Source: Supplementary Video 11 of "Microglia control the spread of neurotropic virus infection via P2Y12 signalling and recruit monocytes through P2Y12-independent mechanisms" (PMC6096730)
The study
The authors use a genetically modified pseudorabies virus, a neurotropic herpesvirus, to study how mouse microglia respond to infected cells, and test the roles of the purinergic receptors P2X7 and P2Y12 in mice and in primary cell cultures.

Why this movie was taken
It compares microglia lacking one or the other receptor. Primary microglia from knockout mice were seeded on wild-type mouse astroglial cultures infected with the virus strain BDG. Left panel: P2RX7-/- microglia; right panel: P2RY12-/- microglia. Grey is phase contrast, showing all cells. Green is GFP whose expression is started by the virus, so it marks infected cells; no separate microglial marker is described for this movie. Phase-contrast and fluorescence images were taken every 10 min over about 12 h; a clock in hours is printed at lower right. Scale bar 20 µm.

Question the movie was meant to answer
How do microglia of each genotype behave towards infected cells over this period, do they take any up, and do the two panels differ?

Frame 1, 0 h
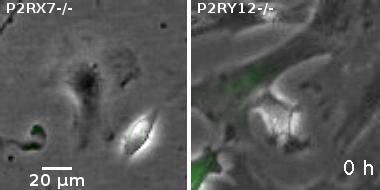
This co-culture pairs a wild-type astroglial sheet infected with the herpesvirus strain BDG with microglia lacking one of two purinergic receptors. Infected cells make GFP once the virus switches on its expression, so GFP reports infection rather than cell type. In other work, stressed or dying cells release ATP, which ectoenzymes break down to ADP. Microglial P2Y12, a Gi-coupled ADP receptor, steers processes and migration toward the source, whereas P2X7 is a cation channel opened by high ATP and linked to inflammatory signalling. The comparison asks whether microglia can still find and engulf infected cells without either receptor.

At the start, infection is already established in both cultures. Beside the P2RX7-/- microglia, GFP sits in a small, curved, compact body, perhaps a shrunken infected cell or fragment. A raised, phase-bright spindle cell and a thin, dark, spread cell nearby are candidate microglia, but without a marker only their behaviour can support that. In the P2RY12-/- culture, a flat elongated cell, probably an astrocyte, carries weak GFP and a cell at the field's edge carries more, suggesting different stages or levels of viral expression. A refractile, ruffled cell lies close to the weakly labelled one and could be a microglia. No uptake can be judged yet.

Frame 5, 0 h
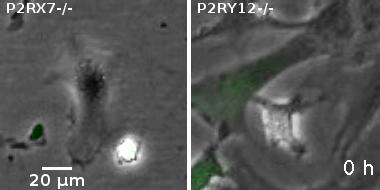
The P2RX7-/- microglia are probably scanning their surroundings. The thin, spread cell behaves as microglia do, pushing out sheet-like lamellae with dark ruffled edges, withdrawing the one on its right side and then spreading another downward, while its body barely moves. Such turnover implies active actin remodelling at the membrane, so lacking P2X7 has not stopped protrusion. It has not clearly gripped a target.

Its spindle-shaped neighbour draws in its pointed ends and becomes a highly refractile sphere within a few frames, roughly half an hour, so it is losing adhesion. Early death, infection-induced rounding or entry into mitosis could all explain this, and it carries no convincing GFP. This weakens my earlier suggestion that it is a microglia. The GFP-positive fragment also gathers into one compact body.

The P2RY12-/- candidate refolds its ruffled upper edge but stays beside the weakly GFP-positive cell, which keeps its shape and signal. Neither culture shows uptake yet.

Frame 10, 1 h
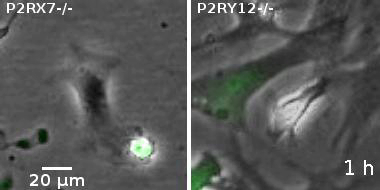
The rounded cell beside the P2RX7-/- microglia is now declaring itself infected. GFP is at most a trace in it at first, then becomes clear within one 10-min step near 1 h and holds level, so infection-induced rounding explains its earlier loss of adhesion better than mitosis. Alphaherpesviruses can remodel the host actin cytoskeleton (PMC7694389), and the small surface blebs fit a dying or detaching cell. The sphere's glare hides weak GFP, so expression may have begun somewhat earlier.

The candidate P2RX7-/- microglia repeatedly spreads a lamella toward its lower side and pulls it back into a narrow tail. Its tip already comes up to the sphere midway, withdraws within about 10 min, then returns by 1 h, when the sphere shifts about 8 µm away from the microglial body. The target is therefore loose enough to be displaced. This could be recognition of a dying cell or chance contact during scanning; the sphere remains whole. Nearby, a second compact body beside the first GFP-positive one also gains signal.

The P2RY12-/- candidate repolarises, replacing its several ruffled corners with one long process directed away from the weakly GFP-positive cell, in which GFP is rising. It can therefore still reorganise its actin, but shows no attraction to this neighbour, and no uptake.

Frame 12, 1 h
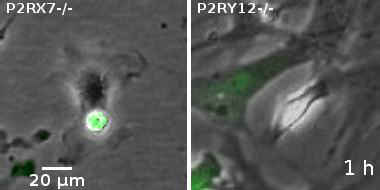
The P2RX7-/- microglia has captured the infected cell. Within about 10 min of the lamella's return, the GFP-positive sphere moves about 26 µm to the microglia's lower pole, then about 10 µm more, tight against its body. The microglial body hardly shifts, so the target comes to it. Probably the lamella adhered and retracted by actomyosin contraction, hauling in a cell that had already lost its grip. Passive drift is less likely, since the sphere stops exactly at the microglia and stays. This makes chance contact a weaker explanation and shows that P2X7 is not required for capture, at least by this cell.

The microglia then spreads thin sheets beyond the sphere on both sides, perhaps the start of a phagocytic cup, while ruffling also continues at its upper side. The target remains whole, refractile and more clearly GFP-positive than before, so viral expression is probably still advancing and internalisation is unproven.

The P2RY12-/- candidate only tightens its folds into a narrower, two-ended spindle, without engaging its weakly GFP-positive neighbour. That neighbour is still spread and attached, so the targets are not equivalent.

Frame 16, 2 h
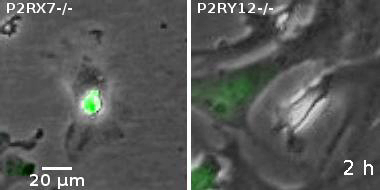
The P2RX7-/- microglia is drawing its captured cell further in and has probably begun engulfing it. The infected cell advances about another 13 µm and now overlaps what was the lower half of the microglial body, whose dark central mass becomes shorter and paler. The microglia may be flattening and feeding membrane around its cargo, although a target resting on top could look similar.

The GFP-positive cell also stops being an even sphere. Its signal becomes patchier, and by 2 h it bulges toward the microglia, consistent with traction or squeezing by a phagocytic cup, or with blebbing as it dies. It still looks refractile and bright, so closure and digestion are unproven. Meanwhile the microglia's far side spreads and withdraws broad ruffled sheets twice, so scanning continues while it handles prey.

The P2RY12-/- candidate stays put, ruffling mainly at its lower end. Its weakly GFP-positive neighbour remains attached, and no uptake is visible.

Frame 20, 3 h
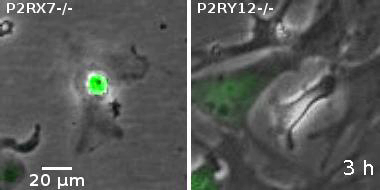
The P2RX7-/- microglia is moving its infected prey to the middle of its own body, the strongest sign of engulfment so far. The GFP-positive cell advances gradually, about 13 µm over the interval. Midway it puts out a knobby bulge beneath a thin curved rim of microglial membrane, perhaps a cup closing over it or blebbing of the dying cell. By 3 h it is compact and round, with sheets extending from both sides of the microglia. Inward transport of a new phagosome, probably along the cytoskeleton, would explain this centring. Its GFP remains strong apart from one dark, signal-poor spot, so digestion is not evident, and prey carried on top of the microglia is not excluded.

The microglia alternately spreads its upper and lower sheets, so handling prey does not freeze its scanning.

The P2RY12-/- candidate pulls its folds into a thin spindle, thickened at its upper end, but does not reach for the still-attached, weakly GFP-positive neighbour. No uptake is visible there.

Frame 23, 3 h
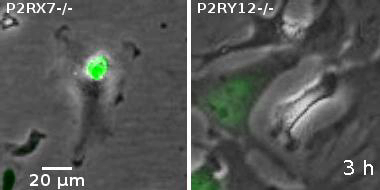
The P2RX7-/- microglia is polarising while it carries its infected prey. It sweeps a broad, ruffled lamella across its upper side, then narrows it to two dark corners, while its lower body stretches into a long tail. The GFP-positive cell shifts about 11 µm toward that front and now sits ahead of the dark central body. This goes against my suggestion that it was being centred by inward transport. More likely the prey travels with the advancing cell body or slides over it, so whether it is inside or on top remains open.

The prey also pushes out a knobby, GFP-poor bulge on one flank and largely reabsorbs it within about 10 min, becoming oval. Such quick reversal favours blebbing of a dying cell over steady cup closure, although microglial squeezing could contribute. Its GFP remains strong, so digestion is not evident.

The P2RY12-/- candidate reworks only the ruffles at its lower end. Its weakly GFP-positive neighbour stays attached, untouched.

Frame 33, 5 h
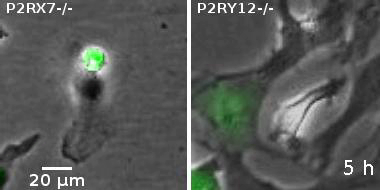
The P2RX7-/- microglia is alternating its protrusion between its two poles, and its hold on the infected cell no longer looks like completed engulfment. It first throws a long ruffled sheet forward, past its prey, which is gone after about 30 min. From 4 h it then switches ends from one image to the next, spreading front corners while its tail is narrow, then a tail lamella while its front is nearly bare, and back again. This is oscillation rather than a settled reversal of polarity; the two poles may compete for a limited supply of actin or membrane. Images 10 min apart cannot give the true period. Its dark central body contracts into a compact mass, while the GFP-positive prey rides at the front end, about 20 µm from that mass. The prey may be adhering to the surface or sitting in a peripheral cup. Its GFP is briefly displaced to one side, suggesting more blebbing, but remains strong, so digestion is not evident.

In the P2RY12-/- culture, the weakly infected cell draws in its upper margin and becomes more compact and brighter, while the gap in the astroglial sheet above it widens. Infection-weakened adhesion could explain this, though neighbouring cells may pull too. The microglia candidate lengthens its tapered upper end without engaging it.

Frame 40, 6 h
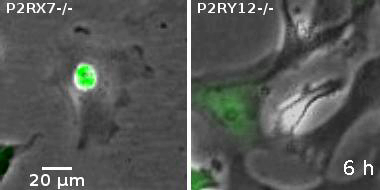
The P2RX7-/- microglia is spreading thin around its infected prey, making engulfment plausible again, though still unproven. It throws out a ruffled sheet to one side and pulls it back within about 10 min, then repeats this with a larger one. By 6 h it has several ruffles in different directions, including one beyond the prey. Its dark central mass stretches, pales and almost disappears, so its thick body is probably flattening as membrane and cytoplasm move outward. The GFP-positive cell, briefly angular midway as if squeezed or blebbing, rounds up again and moves about 13 µm back over that body. It now lies within the microglia's footprint rather than at its pole, either in a phagosome or deep cup or on a flattened cell. Its GFP is still strong, so digestion is not evident.

The P2RY12-/- candidate mainly withdraws its dark lower ruffle. Its weakly infected neighbour becomes more triangular, consistent with continued contraction, but keeps its GFP and shows no uptake.

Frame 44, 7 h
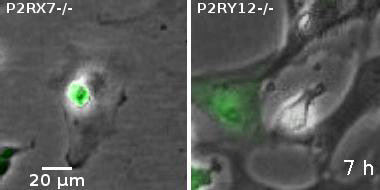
The P2RX7-/- microglia is still remodelling itself around its infected prey, and its body thickens again after the earlier flattening. It spreads two dark ruffles on its upper side, then lets them fade. Its lower sheet advances with a dark ruffled rim, collapses to a narrow tail within about 10 min, then spreads again by 7 h. Meanwhile the GFP-positive cell moves about 12 µm toward that lower side. A dark central mass reappears just beside it, within a shared phase-bright halo. The two are therefore closely joined, but the prey again sits next to the thick body, as a peripheral phagosome, a deep cup or surface attachment would allow.

The prey, briefly knobby, ends compact, with a less refractile centre. This may be condensation or early breakdown, but GFP persists, so digestion is unproven.

The P2RY12-/- candidate shortens its tapered upper end and gathers its lower part into a brighter, thicker mass. It can contract, yet does not engage its attached, GFP-positive neighbour.

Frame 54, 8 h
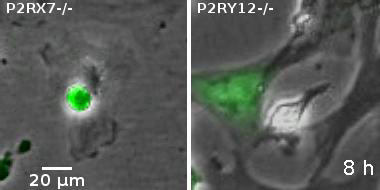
The P2RX7-/- microglia keeps hold of its infected prey without visibly digesting it. The prey loses its knobs, becomes a smooth sphere, and GFP fills it more evenly by 8 h, reversing the paler centre that I thought might be early breakdown; part of this clearer signal comes from its interior becoming less refractile. Because GFP is quenched in an acidic phagosome (PMC11024195), the prey is probably still bound outside, in an open cup or in an immature phagosome. The microglia meanwhile retracts its lower sheet to a stub, then re-extends it with a ruffled rim, while brief ruffles sweep its upper side. Nearby, a GFP-positive process swells at its tip into a bead on a thin neck, suggesting that another infected cell is fragmenting.

In the P2RY12-/- culture, the infected cell brightens further but stays attached, so viral expression is probably advancing. The more strongly infected cell at the field's edge retreats almost out of view, perhaps by contracting; no microglial candidate is seen taking it. The microglia candidate sends dark ruffles from its lower end, and its thick body shifts about 8 µm toward the first infected cell until their margins nearly meet. This is its closest approach so far, but without capture; reshaping alone could explain it.

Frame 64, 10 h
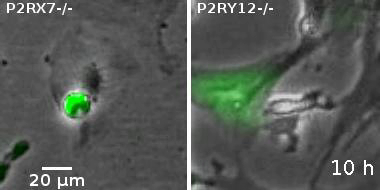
The P2RX7-/- microglia still holds its infected prey tightly, but the prey's interior is now changing. The prey stays round beside the thick body while ruffles probe several directions in turn, one far ahead of the cell. By 10 h a broad, faint sheet borders the prey's flank and the lower tail has shortened. Late in the interval GFP withdraws from one side of the sphere, leaving a pale crescent and then a notch. Blebbing, vacuole formation or early membrane breakdown could explain this. The remaining GFP is strong, so digestion and full enclosure remain unproven.

The P2RY12-/- candidate flattens from a thick mass into a slender spindle and extends its far end away from the infected cell, so its earlier approach was probably reshaping. The infected cell instead spreads a weakly GFP-positive margin toward it, until they appear to touch without capture. A refractile granule travels about 20 µm inward across that cell, perhaps as transported cargo or surface debris. Faint GFP also appears in another astroglial cell, suggesting newly detectable infection.

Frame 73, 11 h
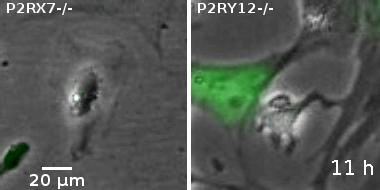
The infected cell held by the P2RX7-/- microglia collapses, and its remnant merges with the microglial body. About half an hour after the clock turns to 10 h, all its visible GFP and its refractile outline disappear between two successive images, within 10 min. A grainy, dark, rounded body with one very refractile granule is left in its place. Because GFP and refractility go together, membrane rupture with leakage of cytosolic GFP is more likely than acid quenching alone; the earlier notch may have been its prelude. Lytic death, microglial squeezing or rupture inside a phagosome could each cause it. The remnant stays where the prey was, so detachment of the whole prey is unlikely. Over the next 20-30 min it closes up with the microglia's dark central mass until the two form one granular body, the strongest sign of uptake so far, although debris lying on top is not excluded. Only faint specks of GFP, close to background, flicker there near 11 h. The microglia still ruffles. Nearby, the beaded GFP-positive process thickens into one piece, weakening my fragmentation idea.

The P2RY12-/- candidate keeps its spindle shape until the last 10-20 min, then shortens into a folded, knobby mass with a thin process reaching an astroglial strand. Its infected neighbour brightens slightly and pulls in its faint margin, while the refractile granule travels about 20 µm more to its far side. No uptake is visible.

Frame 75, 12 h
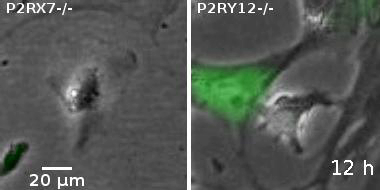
The P2RX7-/- microglia outlives its prey and goes on scanning with the remnant still against or inside its body. No GFP returns there by 12 h, so the infected cell was lost as an intact compartment, not briefly dimmed. The refractile granule and dark grains stay in place, probably as ingested or tightly bound debris. A curved ruffle appears far ahead of the cell and is gone by 12 h, when others arise on two sides, while the tail broadens and then narrows.

The P2RY12-/- candidate first withdraws its lower ruffles. It then thickens its thin process into a broad, dark, grainy band toward the astroglial strand, as if moving cytoplasm into it, and extends one lower protrusion. Its infected neighbour stays attached and GFP-positive, untaken.

So only the P2RX7-/- microglia captured a target here. The P2RY12-/- candidate sat beside its infected neighbour and came to touch it, so what it lacked was capture rather than proximity. This fits P2Y12 being needed for uptake as well as for finding targets, but one cell per genotype and unlike targets (one rounded and loose, one attached) cannot establish it.

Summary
Virus-driven GFP reports infection in a wild-type astroglial sheet, and knockout microglia on top may sense, capture and engulf infected cells. In other work, dying cells release ATP; P2Y12 senses the derived ADP and guides processes. P2X7 opens at high ATP, and has also been reported to act as a scavenger receptor for phagocytosis when ATP is low (PMC8005553). The microglia are identified here only by behaviour.

Beside the P2RX7-/- candidate, a spindle-shaped cell rounded up soon after 0 h and then gained GFP. A lamella touched it more than once, and just after 1 h the cell was pulled about 26 µm to the microglial body within 10 min. For roughly 9 h the microglia ruffled, alternated protrusions between its poles and carried this prey from one side of its body to another, while the prey blebbed but stayed strongly GFP-positive. About half an hour after the clock reached 10 h, GFP and refractility vanished within a single 10-min interval. The granular remnant merged with the microglial body over the next 20-30 min and stayed there through 12 h.

The P2RY12-/- candidate refolded its ruffles and processes throughout but captured nothing. Its infected neighbour contracted early, stayed attached and brightened about fourfold between 1 and 12 h.

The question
The movie answers this partly. The P2RX7-/- microglia touches and captures an infected cell (1 h), holds it (5 and 8 h) and ends with only its remnant, joined to its own body (11-12 h), so P2X7 is not required for capture. Uptake is likely, but phase contrast cannot fully separate internalised from surface-bound prey, and rupture could also remove GFP. The P2RY12-/- microglia stays close to an infected cell from 0 to 12 h, and touches its margin from about 9-10 h, without capturing it. The panels therefore differ, and the missing step is capture rather than proximity. This agrees with work in which P2Y12 is needed for normal removal of apoptotic cells in the hippocampus (PMC7044727).

Each panel shows only one candidate, and the targets differ in adhesion. The study's companion recording of a wild-type microglia shows why that matters: it took up a rounded infected cell, yet left an attached one nearby for about 19 h and drew it in only after it rounded. The P2RY12-/- cell's failure may thus partly reflect a target that never rounded.

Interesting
First, the captured cell kept its GFP for about 9 h, then lost it abruptly. In the wild-type recording, prey also stayed bright against the microglial body, for nearly 5 h, then lost most of its GFP within about 20 min and left similar dark, grainy material. Abrupt loss is therefore not peculiar to P2X7 deficiency; whether the longer hold is cannot be told from single cells. Acid quenching, lysis or rupture in a phagosome remain possible; I am sure of the timing but not the cause. A microglial membrane marker, a pH-sensitive prey dye and propidium iodide would separate these.

Second, the microglia switched protrusion between its two poles from image to image around 4-5 h, and the prey later changed sides of its body. The poles may compete for actin or membrane, and the prey may ride on surface actin flow or sit in a phagosome moved by the cytoskeleton. I am confident of the movements, not the mechanism. Imaging every 30 s, with confocal z-stacks and low-dose actin or microtubule inhibitors, could test it.

Third, one infected cell rounded before GFP was detectable, whereas another stayed attached while GFP rose. Cell type or infection stage may set adhesion, and thus ease of capture; the wild-type recording supports this, though from few cells. Lineage markers, and offering rounded and attached targets to both genotypes, would test it.

